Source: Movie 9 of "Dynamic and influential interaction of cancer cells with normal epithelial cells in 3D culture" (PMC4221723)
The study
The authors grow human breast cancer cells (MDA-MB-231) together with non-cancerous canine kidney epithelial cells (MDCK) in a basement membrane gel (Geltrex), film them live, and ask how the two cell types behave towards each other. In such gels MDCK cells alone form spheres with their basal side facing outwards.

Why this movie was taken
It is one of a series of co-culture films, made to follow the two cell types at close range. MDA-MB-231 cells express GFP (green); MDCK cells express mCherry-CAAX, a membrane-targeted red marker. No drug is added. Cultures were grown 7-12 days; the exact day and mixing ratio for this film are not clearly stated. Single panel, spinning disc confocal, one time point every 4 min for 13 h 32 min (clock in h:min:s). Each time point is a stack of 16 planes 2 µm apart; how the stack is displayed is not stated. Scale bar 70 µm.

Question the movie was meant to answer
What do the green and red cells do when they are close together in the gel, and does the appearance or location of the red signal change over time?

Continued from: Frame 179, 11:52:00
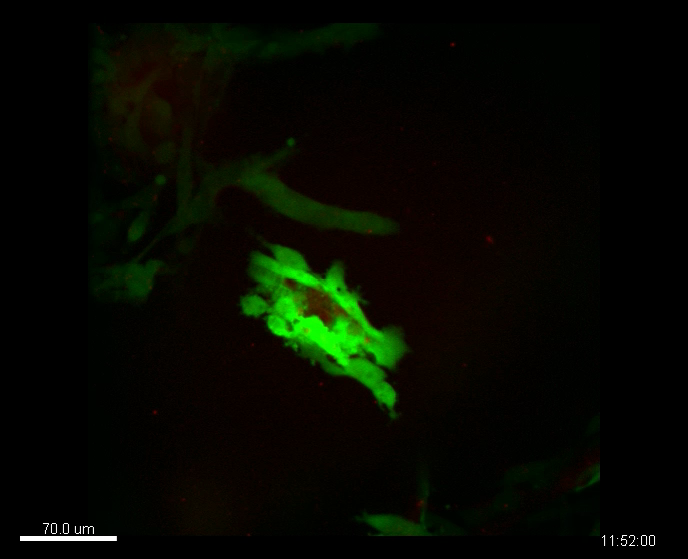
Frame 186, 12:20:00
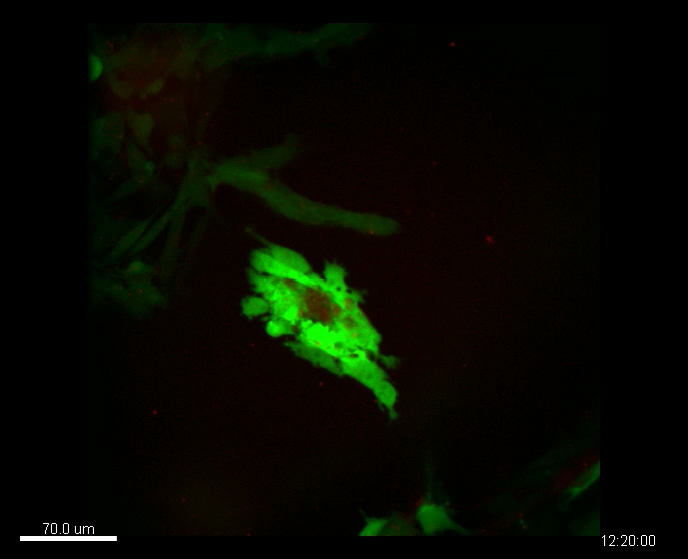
The cancer cells draw in one end of the cluster while keeping their mCherry store enclosed. The broad GFP-positive sheet at the cap end narrows from about 12:08 and by 12:20 has pulled back nearly 20 µm, leaving a thin spike that suggests actomyosin retraction with one adhesion still holding. The travelling mCherry spot is drawn back about 9 µm at the same time, as cargo inside the retracting cell would be. Meanwhile, the tight flank band loosens into a broader, uneven layer in which another mCherry spot emerges beside the store, and the mCherry streak regathers into a rounder patch about 25 µm across.

The jagged GFP-rich band shortens and breaks into uneven clumps, so its spreading was not sustained, but the mCherry spot it has long carried stays inside the largest clump. The nearby ring fills into a compact body by 12:16 without visible mCherry inside, suggesting a collapsed vacuole or closed bleb rather than MDCK uptake.

At the lower margin, a compact cancer cell with thin processes becomes distinct from 12:12 beside mCherry specks, by moving in or contracting. Changing focus probably explains much of the difference in the outer strand, where the mCherry spot holds near the tip.

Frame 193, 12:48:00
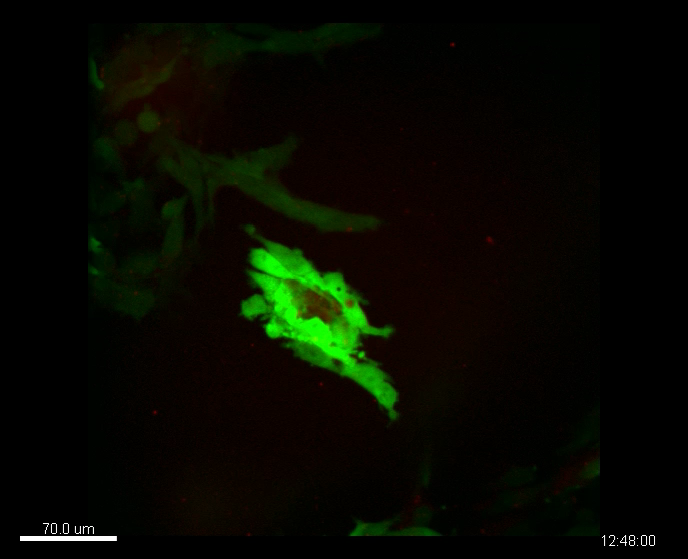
The flank cell swaps one protrusion for another while the cluster again stretches its mCherry store. The thin spike left by the earlier cap-end retraction shortens and is no longer continuous by 12:40, leaving small GFP-positive beads. A new process grows from the flank between 12:40 and 12:48, reaching nearly 20 µm, probably by actin-driven protrusion finding a fresh hold.

From about 12:32 the central mCherry lengthens from a rounded patch into a sharp-edged diamond over 40 µm long, beside a clearer flank border and a more compact GFP-rich clump. Neighbouring cells pulling apart would expose trapped MDCK material this way, although a focus step near 12:32, when distant rounded cells appear, may contribute. One mCherry spot about 5 µm across becomes distinct within the flank and stays put, consistent with a stationary internalised body.

The outer strand's tip withdraws about 12 µm, and the mCherry spot inside it moves back about 16 µm in the same direction, so cargo and cell body probably retreat together. The compact cell at the lower margin flattens and slips largely out of view, leaving mCherry specks behind.

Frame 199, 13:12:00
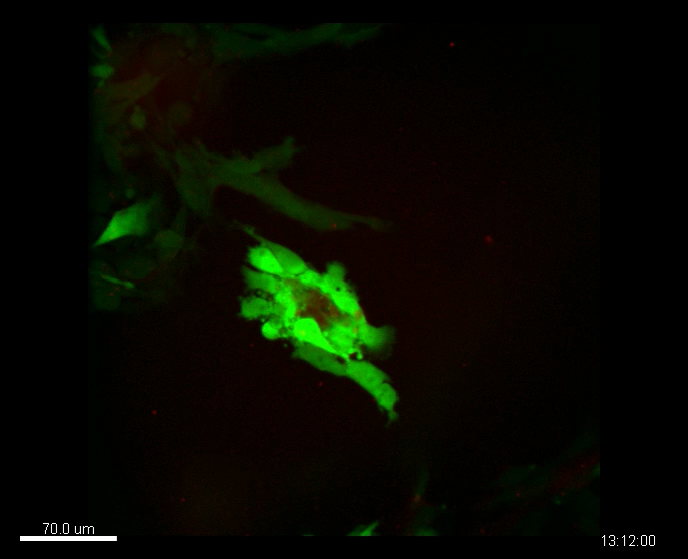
The contracted cell beside the mCherry store regains a healthy-looking shape. The uneven GFP-rich clump resolves by 13:04 into a smooth wedge that keeps its sharp border and tapered tail to 13:12. The mCherry spot that marked the original disc, the star and the band lies inside it, so one and the same cell has rounded, blebbed and recovered without visibly dividing, which argues against apoptosis for this cell. Near the side lobe, where its partner had been, small GFP-poor holes and beads multiply, either vacuoles and blebs in a stressed cell or debris.

The flank process thins by 13:00, and a broad, dim lobe replaces it by 13:12, so any new hold was brief. The flank's mCherry spot stays put until about 13:00, then shifts roughly 7 µm toward the cap and loses its round outline, perhaps carried by the deforming cell. The central mCherry becomes more irregular as GFP-positive material presses in, but stays enclosed.

Outside the cluster, a bright cancer cell enters the field, advancing about 30 µm, fastest before 13:00. Changing focus may contribute.

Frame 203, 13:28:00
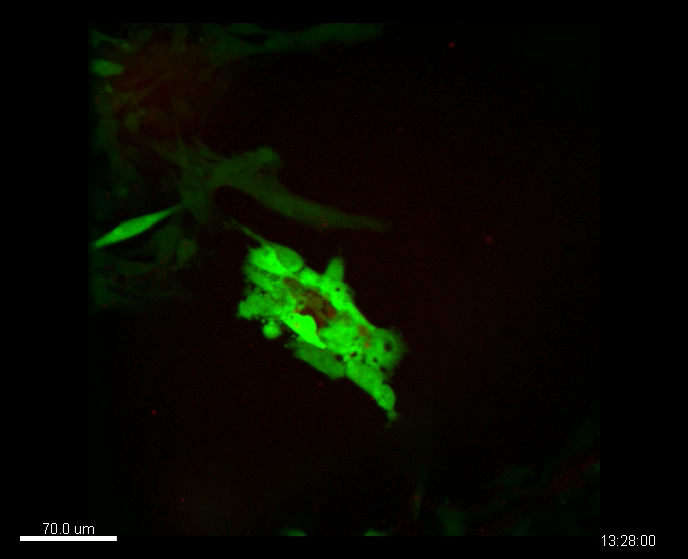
The cancer cells keep remodelling around a persistent mCherry store as filming nears its end. At the cap end, the broad lobe brightens and advances about 8 µm, so its protrusion is lasting. Round GFP-poor holes become clear in it by 13:28, probably vacuoles, perhaps exposed by thickening or focus.

The central mCherry resolves into sharper, angular strips around a GFP-positive island, consistent with MDCK remains wedged between cells. Two mCherry spots, one from the flank and the other the long-distance traveller, each move about 13 µm toward the advancing lobe and lie close together at its base by 13:28. Their moving along with the lobe fits cargo carried into a protruding cell, but depth overlap is not excluded. The wedge cell shortens its tail and develops a notch by 13:28 while keeping smooth borders and its own mCherry spot, so it still looks alive.

Outside the cluster, the bright cancer cell narrows into a spindle as its leading tip extends roughly 20 µm toward the outer strand, suggesting mesenchymal polarisation. One strand branch withdraws and blunts after 13:24.

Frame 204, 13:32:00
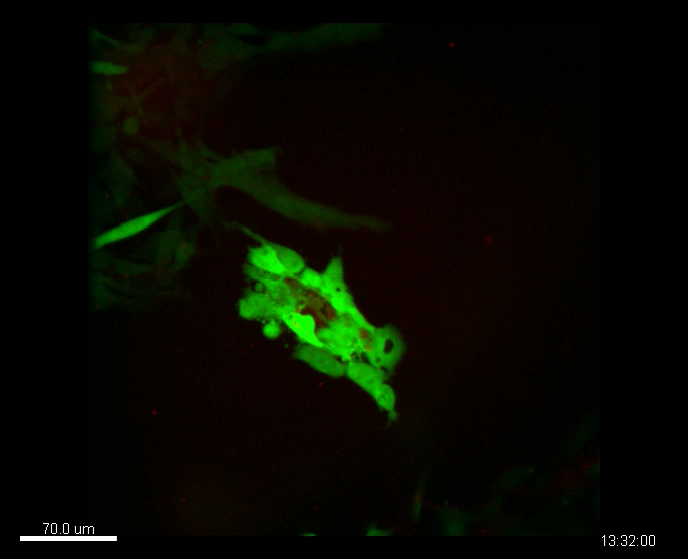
The cancer cells keep remodelling in the last four minutes, but their central mCherry store barely changes. In the cap-end lobe, the small GFP-poor holes give way to one larger, elongated hole about 10 µm long. This supports fluid-filled vacuoles that fuse or swell, although a gap opening through a thin sheet is possible. At the ragged end, a rounded body about 7 µm across becomes distinct inside a dark ring, perhaps a bleb in a cleft or a vacuole with contents. The flank protrusion sharpens from a blunt tip to a point with a fine thread, probably a retraction fibre or filopodium.

One of the two mCherry spots at the lobe's base becomes more compact, and the spot in the smooth wedge cell stays there, fitting uptake without proving it. Over the whole film, mCherry in the cluster is repeatedly deformed and individual spots travel, but most stays enclosed among cancer cells and the total signal shows no lasting fall. Outside the cluster, cancer cells along the strand carry mCherry spots of their own. The probable MDCK sphere remains a blurred body with cancer cells across it, never sharp enough to show whether it is intact.

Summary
Cancer cells in this gel hold together as a cluster around mCherry-marked MDCK material, continually changing shape and contacts through probable actin-driven protrusion and actomyosin contraction. At 0:00 the cluster is compact, roughly 100 µm long including the cap cell. By 3:04 it probes the gel with ragged edges and sheets. By 8:32 its cells have drawn into strips that part at the cap end, yet contact returns by 9:12. At 13:32 it is a lobed, loosened group about 160 µm long with more than twice its starting outline area, centred near its starting place; focus changes may contribute to the growth. Two rounded cells turn jagged by 10:24. One, identified throughout by an mCherry spot, contracts, spreads, clumps and is a smooth wedge by 13:04; the other leaves beads and a ring, and may have died. An outer-strand cell divides at 7:16. The enclosed mCherry is squeezed, streaked and regathered, while small mCherry spots ride among or inside cancer cells, both in the cluster and outside it.

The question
Partly. The cancer cells surround mCherry-marked material and rearrange around it, and the signal changes more in shape than in overall location. It is a dim patch at 0:00, an angular patch at 3:04, thin streaks at 8:32, a broader streak at 11:52 and angular strips at 13:32, with no lasting fall in total signal after about 2:40. One spot moves to and fro for the whole film: near the ragged end at 1:44, along the flank from 3:32, at the cap by 7:48, back in the middle by 9:12, near the cap again by 11:52 and at the cap-end lobe by 13:28. Other spots stay with particular cells, two pass to the daughters of the dividing strand cell, and one runs nearly 40 µm inside the outer strand between 10:56 and 11:52. This makes uptake of MDCK membrane likely, although in the cluster depth overlap and trapping in clefts remain possible. Cancer cells also lie across a blurred mCherry body, probably an MDCK sphere out of focus. The original engulfment or death of MDCK cells was not seen, so how living MDCK cells behave is not answered.

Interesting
1. The cluster lengthens and loosens without dispersing (0:00 to 13:32). Adhesions other than classical E-cadherin contacts, or shared matrix, may hold it. I am fairly sure of the reshaping but unsure of the cause. Full-depth imaging with labelled matrix, N-cadherin staining and integrin or N-cadherin blocking would test this.

2. A cancer cell, or at first perhaps a lobe, stays round from 3:44, is joined by a rounded neighbour by 9:12, turns jagged at 10:24 and recovers by 13:04 without a visible division. I am fairly confident that it is one cell, from its mCherry spot, but not of why it rounded; stress or failed mitosis are possible. A histone marker with a caspase reporter would separate them and show whether the neighbour died.

3. Cancer cells appear to carry MDCK membrane as long-lived cargo: spots persist for hours, move both ways and are shared at division (7:16). Non-immune cells, cancer cells included, can engulf dying neighbours (PMC6695441). I am moderately confident of uptake and not of its route. Lysosome labelling, a cancer-cell membrane marker and isotropic z-stacks would show whether the spots are inside, and blocking uptake or microtubules would test how they enter and move.

